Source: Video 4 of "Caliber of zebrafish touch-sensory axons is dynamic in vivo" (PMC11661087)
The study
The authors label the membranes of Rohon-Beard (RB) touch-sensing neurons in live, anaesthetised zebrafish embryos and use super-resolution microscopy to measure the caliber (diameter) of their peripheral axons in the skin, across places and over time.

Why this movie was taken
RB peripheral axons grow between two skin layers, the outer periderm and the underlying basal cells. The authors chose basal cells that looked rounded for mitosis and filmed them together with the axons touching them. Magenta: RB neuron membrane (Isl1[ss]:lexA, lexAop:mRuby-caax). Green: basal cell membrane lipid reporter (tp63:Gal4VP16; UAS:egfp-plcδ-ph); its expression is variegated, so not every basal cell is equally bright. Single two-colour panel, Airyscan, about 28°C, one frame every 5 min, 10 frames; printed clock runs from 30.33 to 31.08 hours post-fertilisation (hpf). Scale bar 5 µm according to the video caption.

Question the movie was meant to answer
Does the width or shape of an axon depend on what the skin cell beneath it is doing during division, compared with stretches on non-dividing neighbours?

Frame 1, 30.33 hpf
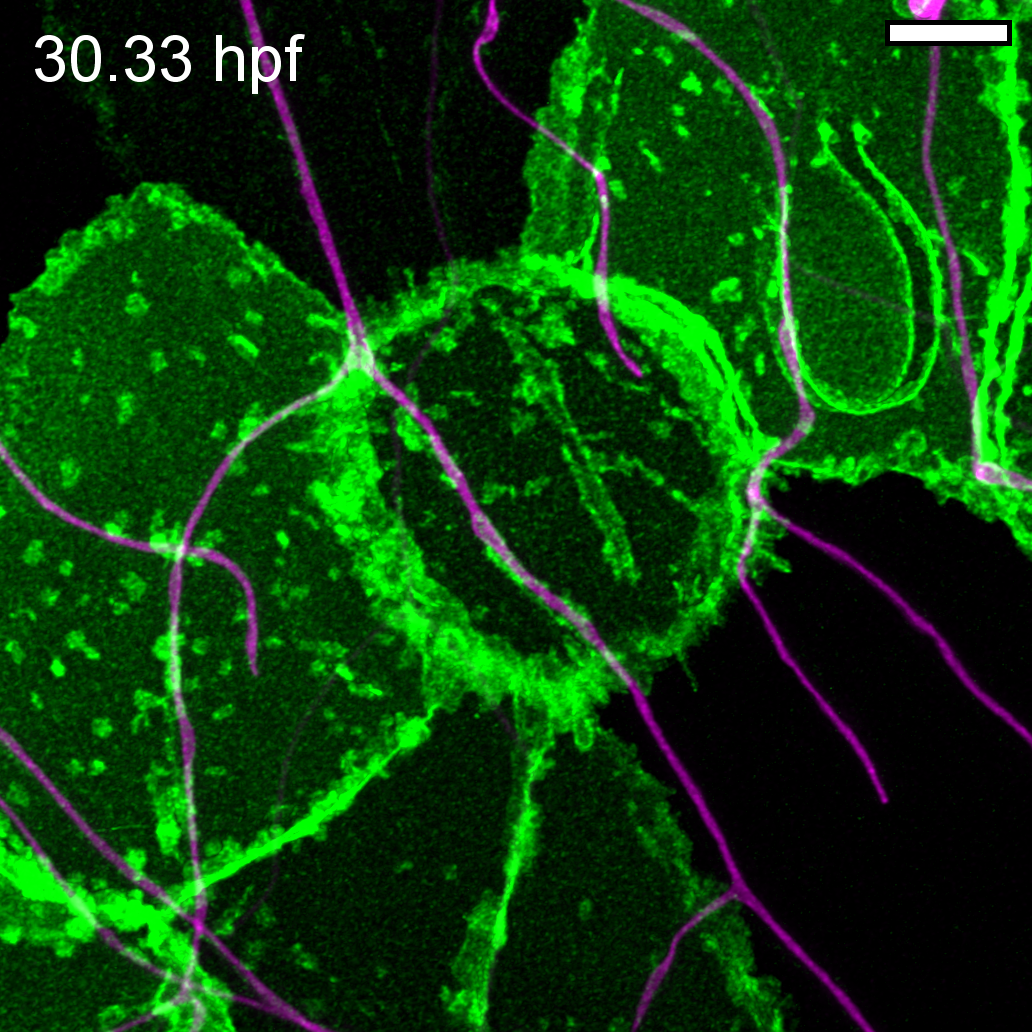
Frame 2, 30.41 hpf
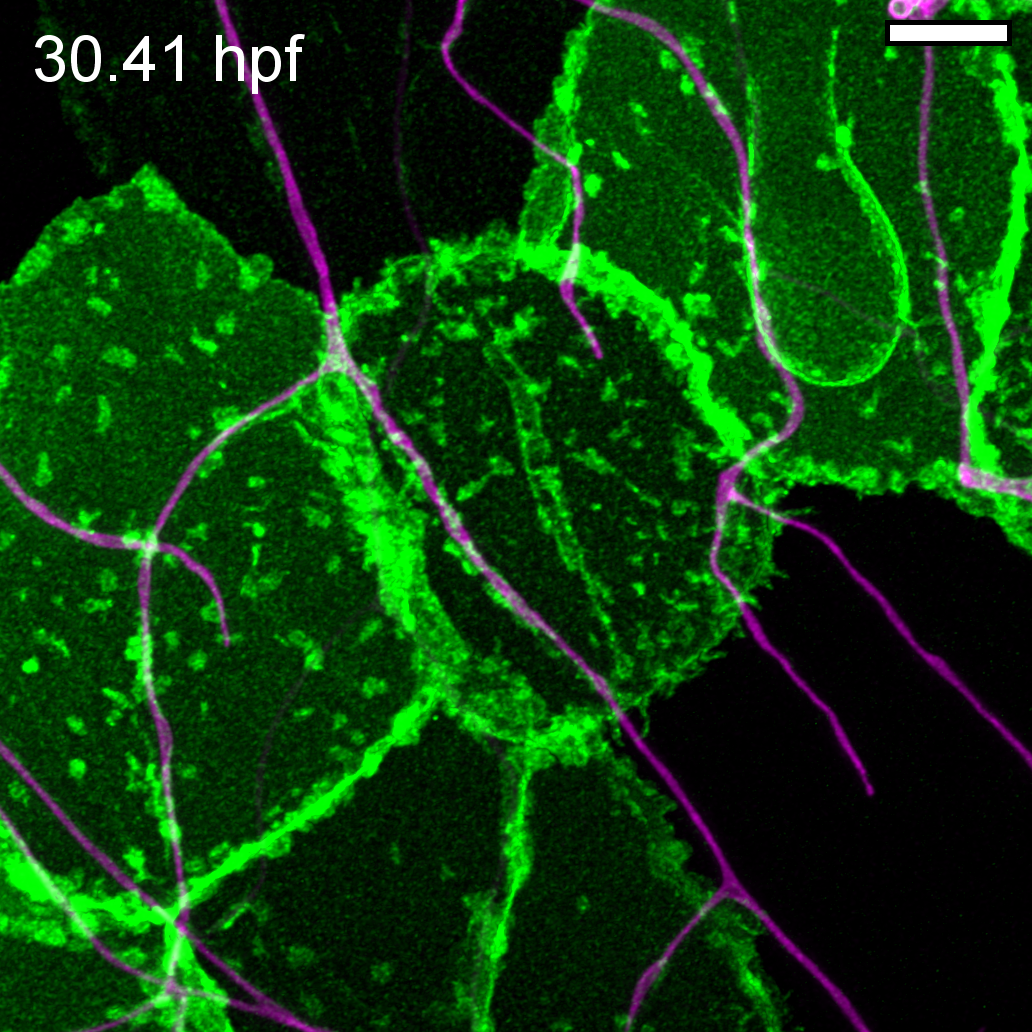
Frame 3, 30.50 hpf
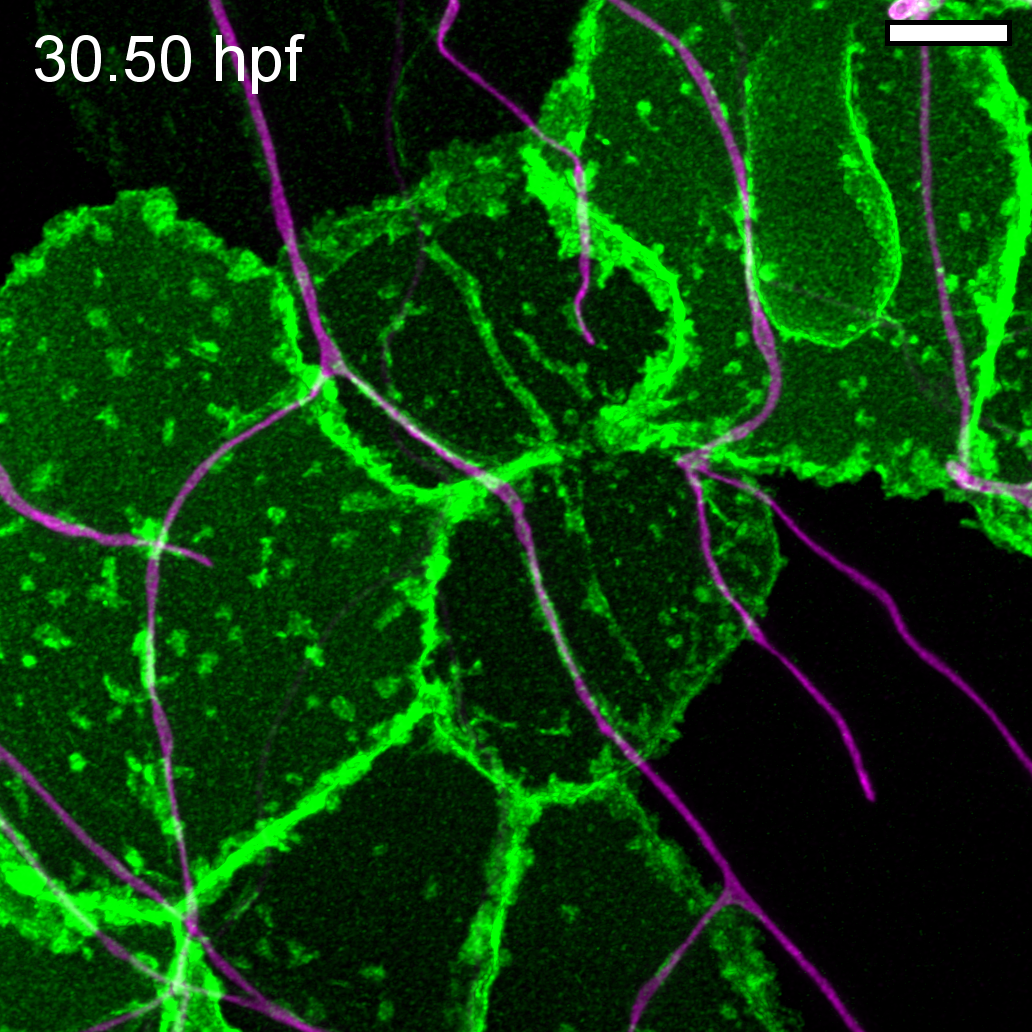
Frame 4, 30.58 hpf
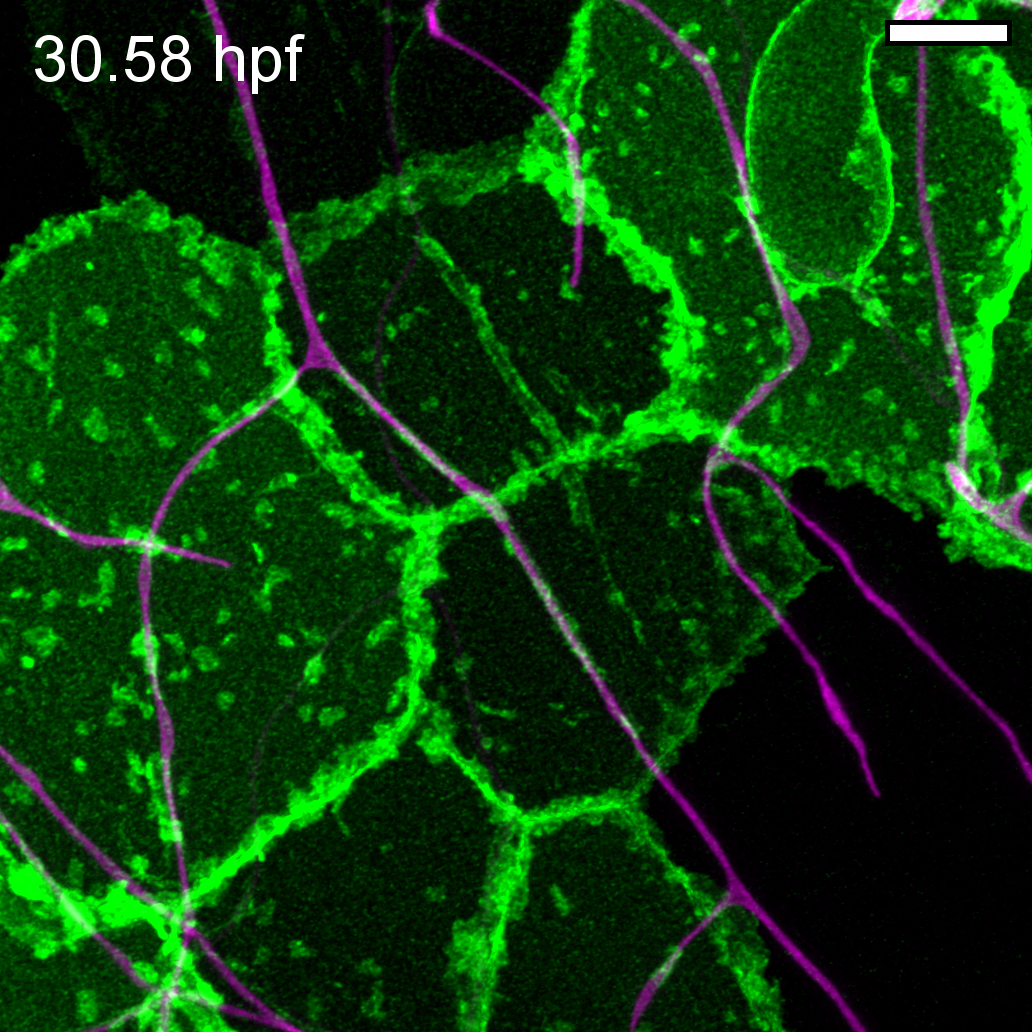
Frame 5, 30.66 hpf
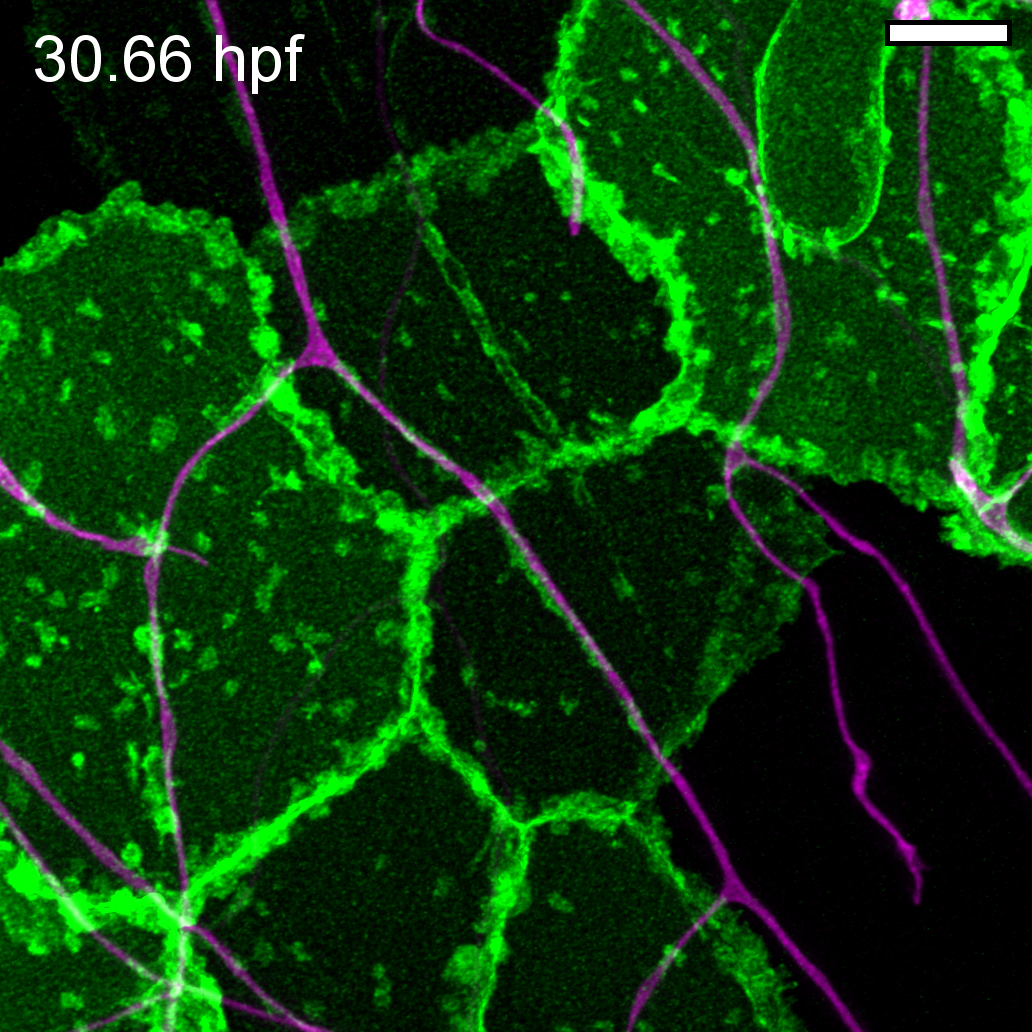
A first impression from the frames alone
Cytokinetic furrow transiently drags overlying sensory axons inward, then they rebound unequally. Seen: within the 5-min interval in which the furrow forms, the crossing axon bends inward by about 2.5 µm at the furrow. The dim axon's fork and the opposite branch point are also drawn in, while stretches beyond the cell barely bend. From 30.58 hpf the crossing axon straightens to a shallow bow and the branch point moves back out, but the dim fork recovers only partly. Inference: axons are mechanically coupled to basal cell membrane tightly enough to follow a furrow, and recovery differs between axons, suggesting different tension or adhesion. The background does not predict bending, and it gives an estimate of how compliant an axon is in skin.

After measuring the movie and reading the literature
Dividing skin cell briefly pinches overlying touch axons
In the one skin-cell division filmed, all three touch axons lying across or beside the cell's middle shifted 2–3 micrometres inward within the five minutes in which it split, then mostly moved back over about 20–30 minutes.

One division in one fish was filmed, so nothing here can be claimed for furrows in general. No perturbation, z-stack or second division exists, and the test of whether axon and cell surface move together failed in the key interval.

Touch axons of zebrafish embryos run between two skin layers, so when a basal cell below them divides they lie on a surface that rounds, pinches and spreads. The first reader saw axons over one dividing cell bend inward at the furrow and recover unequally.

The bend is real. Between 30.41 and 30.50 hpf the crossing axon goes from -0.48 to +2.44 µm off the line joining its branch points, with a kink of about 25°. All three axons at the equator move 2.4–3.0 µm toward the midline, from opposite sides, which rules out drift. Beyond the cell the median displacement is 0.17 µm, and late in the movie the same axon moves at most 0.20 µm in a step. The kink lies on the new daughter–daughter border. The movement is not purely inward: over the lower daughter the axon shifts about 1 µm outward, then returns.

Carriage by the narrowing cell is the likeliest cause, but inferred. A neighbour, the unlabelled periderm or collapse of the rounded dome could contribute.

The inference about rebound is weaker. Once bent, projected axon length stays near 29 µm while the bend flattens and the branch points separate, so spreading daughters could pull it straight; elastic recoil is not needed, though not excluded. At frame 5 the right branch point is back, the equatorial axons just over a third, the dim fork not sideways. By frames 8–10 the distance between fork and right branch point has gone from 15.6 to 12.7 and back to 16 µm; relative to the upper-left branch point, however, the fork never returns. Unequal recovery thus depends on the reference, and differences in tension or adhesion are untested.

The paper prints this division (Figs 7A, 8C), draws a curved axon (8A) and plots border-to-border length (8B), but in the passages read it does not describe displacement at the furrow. Furrows deforming attached epithelial neighbours are known; what is left is the displacement of axons, measured once.

Next: films at 20–30 s with z and a periderm label, many divisions, and cutting the axon outside the cell.

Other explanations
(a) Neighbour or periderm pushes or drags the axon. For: the left neighbour fills the notch; the dim axon and right branch point lie at borders; periderm unlabelled. Against: the crossing axon kinks over the interior, on the new border. About 0.2.
(b) Projection effect as the dome collapses. For: projected contour rises about 1 µm, Fig 7D shows an axon over the dome, and part of the axon moves outward. Against: opposite-sided axons both move inward, with a sharp kink at the furrow. About 0.1 as sole cause.
(c) Drift. Outside landmarks move under 0.35 µm in f2–f3 and axons on opposite sides move oppositely. Excluded.
(d) Ordinary wandering. Media-2 five-minute displacement: median 0.12–0.34, 95th percentile 0.47–1.25 µm with one late step of 1.71; but the 99th percentile reaches 1.7–3.2 µm in some steps, from sprouts and drift not separated here. About 0.03.
(e) Different tension or adhesion between axons. Untested; position and choice of reference can explain the unequal recovery. About 0.1.

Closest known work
Nearest: PMC11661087 / PMC12114523 (opened): same division, printed and analysed for axon length, caliber and pearling. Left as new: the size, direction and time course of sideways displacement in this one division.
PMC5361196 (opened by keyword): in Xenopus epithelium the cytokinetic ring deforms cell junctions without a detected change in cadherin tension; it cites Drosophila work on dividing cells and neighbours (Guillot & Lecuit 2013; Herszterg 2013; not opened). Same: furrows deform attached neighbours. Differs: no axons.
PMC6450671 (opened by keyword): epidermal sheaths around sensory neurites; nothing on division in the passages returned.
PMC8200473 (opened by keyword): review; nothing on division moving neurites in the passages returned.
PMC7423972 (not opened; abstract): rounding cells exert force on their surroundings.

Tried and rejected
Block matching of green membrane features, to test whether axons move with the cell surface: works at f7–f8, fails at f2–f3. Uniform contraction as a headline: withdrawn, because only one axon tests it independently and it misses by up to 0.6 µm. Template tracking failed for the dim fork, BP1 and right branch point; replaced by skeleton branch detection and local thickness maxima. Landmark drift correction after frame 6 is unreliable. The skeleton map includes growing tips and merged axons as false high values. Green border ingression was ambiguous. Media-2 and media-3 cannot serve as true negatives. Ten searches for mitosis or furrows displacing nerve endings found only the source paper and general mitotic mechanics.

